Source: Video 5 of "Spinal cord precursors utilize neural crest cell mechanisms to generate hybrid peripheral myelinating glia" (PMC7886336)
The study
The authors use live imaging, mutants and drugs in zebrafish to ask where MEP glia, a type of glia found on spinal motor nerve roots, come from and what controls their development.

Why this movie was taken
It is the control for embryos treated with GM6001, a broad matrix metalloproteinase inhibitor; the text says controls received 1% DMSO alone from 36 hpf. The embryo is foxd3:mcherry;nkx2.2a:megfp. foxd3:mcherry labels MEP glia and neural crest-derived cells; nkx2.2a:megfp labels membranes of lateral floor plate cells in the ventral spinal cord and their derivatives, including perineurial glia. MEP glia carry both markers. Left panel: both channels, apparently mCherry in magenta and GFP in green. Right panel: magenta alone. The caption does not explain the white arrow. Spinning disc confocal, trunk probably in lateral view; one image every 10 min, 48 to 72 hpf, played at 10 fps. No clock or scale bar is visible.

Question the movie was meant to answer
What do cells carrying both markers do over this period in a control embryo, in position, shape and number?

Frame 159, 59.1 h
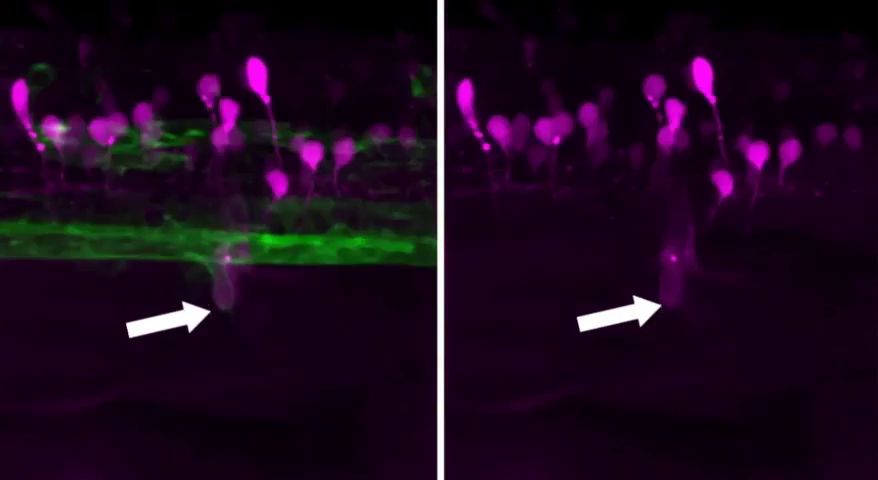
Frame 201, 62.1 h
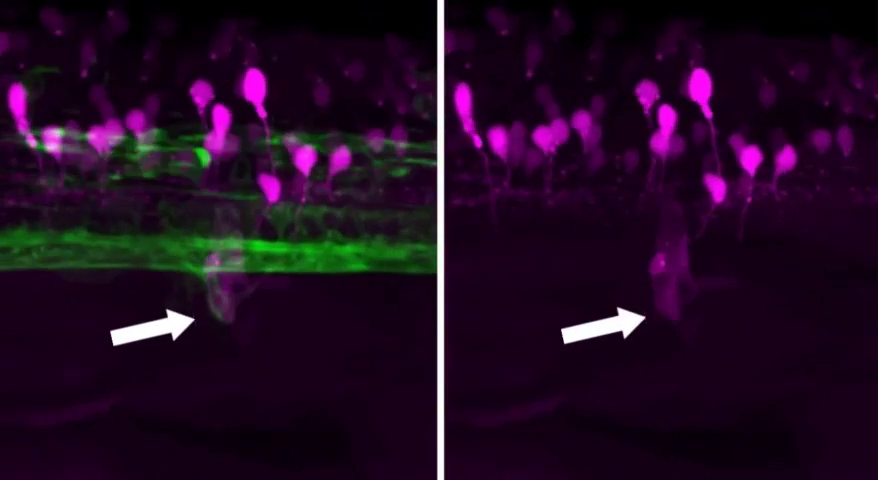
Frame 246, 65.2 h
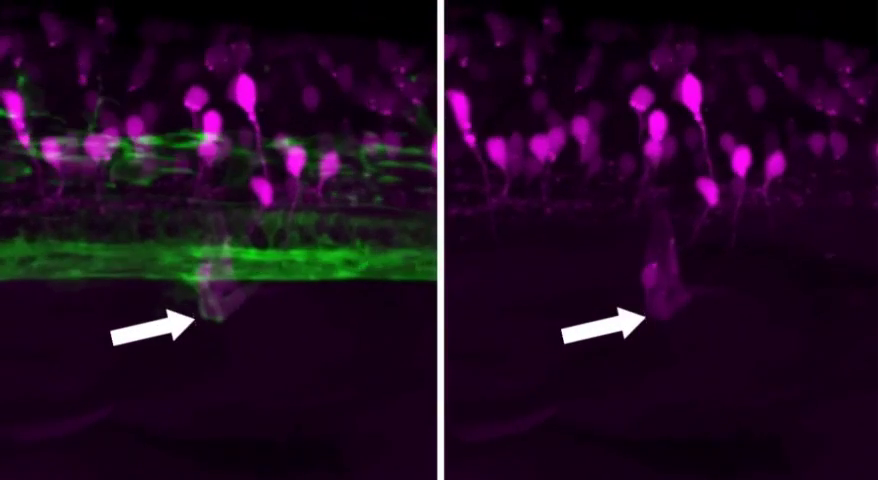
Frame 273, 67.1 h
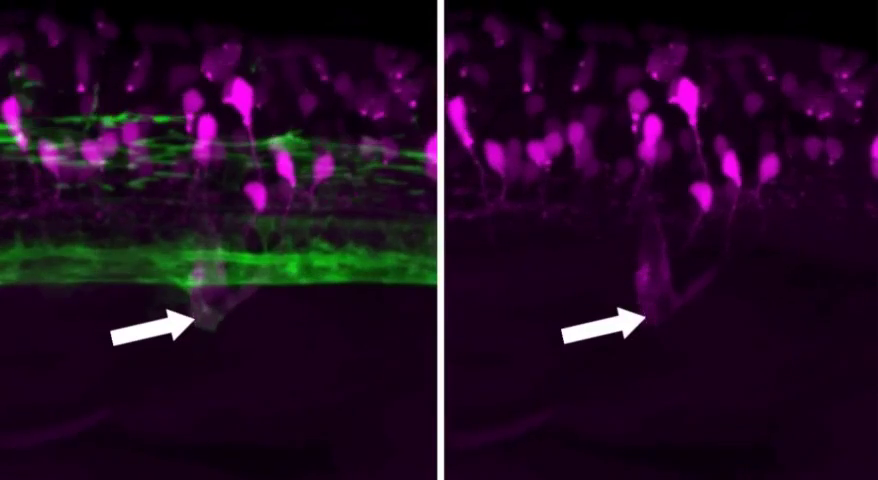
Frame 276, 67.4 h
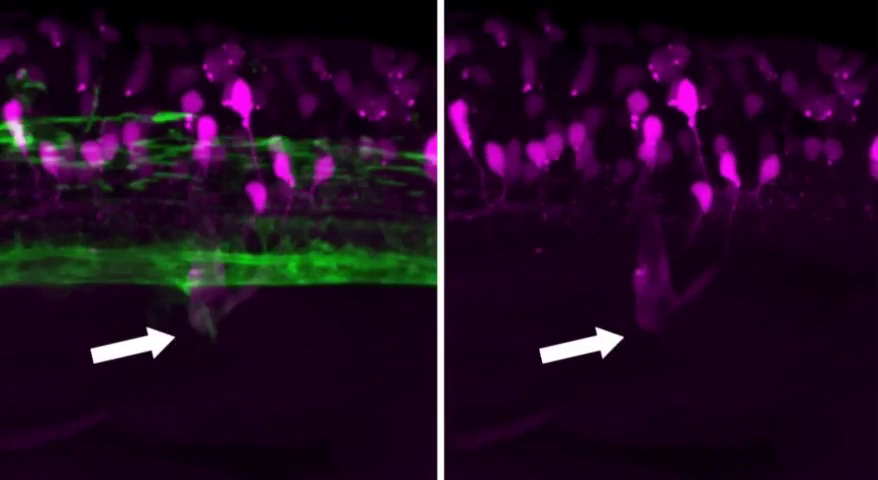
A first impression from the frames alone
The exited glial cell divides across the root while anchored, then its presumed daughters change from stacked to side by side. Seen: about 3.5 h after exit the body rounds, membrane caps its distal end and a transverse wall appears by 60.2 h. The two compartments lie end to end to about 61.6 h, and by 65.2 h overlapping profiles make the root shorter and broader. Inference: division along the root axis first places one daughter near and one far, then intercalation or retraction brings them abreast, perhaps so each takes a different axon bundle. The neck persists, so the cell or its proximal daughter may divide without releasing the border.

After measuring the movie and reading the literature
Nerve-root glial cell divides lengthwise; daughters then shift
After leaving the zebrafish spinal cord, a glial cell divides along the nerve root so its daughters sit one above the other, and in two embryos the pair later came to lie side by side, with one apparently moving into a side branch.

First, what could not be tested: this embryo has no nuclear marker, the images are flattened, and neither daughter is lineage-marked. The daughters' fates and any axon choice therefore rest on following shapes by eye.

The first reader saw an exited double-marked cell divide on the motor root and its two compartments change from end to end to side by side. Both are in the pixels. The cell is spindle-shaped until frame 166, then rounds with a bright distal membrane cap. At 168-173 a dark band, as expected when condensed chromosomes exclude the label, lies across it between two mCherry-bright masses. One image later a transverse membrane wall stands there. The paper reports this division: the movie's own caption states it and Fig 5D counts such events.

Across the movies opened, 5 of 5 divisions in 4 embryos ran roughly along the root. Video 7 shows it with a nuclear marker, within about 2 degrees of vertical. Walls in Video 3 (first division) and Video 4 tilt 17 and 20 degrees, and I did not measure the local root axis there; Video 4 is also a foxd3-mRNA embryo. No special program is needed: a long cell in a narrow tract is expected to divide along its length (inference).

The second step is less secure: 2 of 5. In the main movie the daughters are stacked for nine images; between 196 and 202 the tip shortens from 67 to 53 px and the distal compartment lies to the right of the proximal one. The tip then re-lengthens to 60-63 px at 217-223, and DRG and branch inflate the width. At 235-241 the right-hand compartment moves into a diagonal branch. Video 7 repeats this after about 31 images of stacking, but a dim nucleus at its left could be a deeper cell. Video 4 is still stacked when it ends, and in Video 3 the daughters are unresolved, the upper one nearest the branch. The GM6001 cell never leaves.

The end state is pictured: Fig 4A at 72 hpf marks MEP glia on the root and on the branch. Smith 2014 had reported that MEP glia exit, divide and cover both dorsal and ventral root projections. What I did not find in the text read is the division axis and the stacked-to-abreast step; several figures and Smith's videos went unopened. I take this as a detail of a known process. A neck persists through mitosis, but border contact is unresolved. The clock also needs care: about 115 images at 10 min make 19 h, not 24 h.

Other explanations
(1) The wall is the edge of a perineurial or neighbouring cell. For: nkx2.2a labels perineurial glia; a green, mCherry-poor profile passes at 214-220. Against: rounding and band one image earlier, wall splits one double-marked body, the caption calls it dividing. About 3%.
(2) Abreast stage is projection overlap with a deeper cell, perineurial cell or DRG. For: flattened images; DRG adjacent; width rises near the cord before the change; tip re-lengthens at 217-223; in Video 7 the dimmer left nucleus appears beside the stack from about 355 and the group's mean GFP falls from 130 to about 91. Against: distal compartment followed image by image in the main movie; tip 67 to 53 px between 196 and 202. About 23%.
(3) Simple retraction of the distal cell, not intercalation. Cannot be separated from sliding here; about even.
(4) Orientation is the ordinary long-axis rule in a narrow tract. For: cells are elongated before rounding. Likeliest cause (~80%, inference, untested).
(5) Splicing or drift. Against: images step regularly and depth is measured from the cord edge.

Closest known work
PMC4181976 (Smith 2014), nearest, opened by keyword: a sox10+ or olig2+ cell exits, divides, and by 72 hpf progeny loosely ensheath both dorsal and ventral motor root projections; Fig S2B traces migration and divisions, Video S4 dots each division. Same: division after exit and spread to two projections. Left as new: only the division axis (5 of 5) and the stacked-to-abreast step (2 of 5); its videos were not available and may show both.
PMC7886336 (source), opened by keyword: division, numbers and end state shown; axis and rearrangement not found.
PMC6190867 (review), opened by keyword: exit then division to populate the root.
PMC10562931 (review), not opened, seen in search. One search on Schwann-cell division orientation returned no paper on it, which is thin evidence.

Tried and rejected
GFP-threshold segmentation of the exited cell was clipped by the white arrow and is not used for size. Automatic separation of Video 7 nuclei after frame 268 merged the two, so only group span is quoted and the later tracking is by eye. Two frame-difference attempts failed. The still-frame clock was rejected as exact. A fixed rule that the distal daughter takes the branch was dropped as a claim (Videos 3 and 4). Broadening as evidence for rearrangement was downgraded because DRG and branch enter the width.

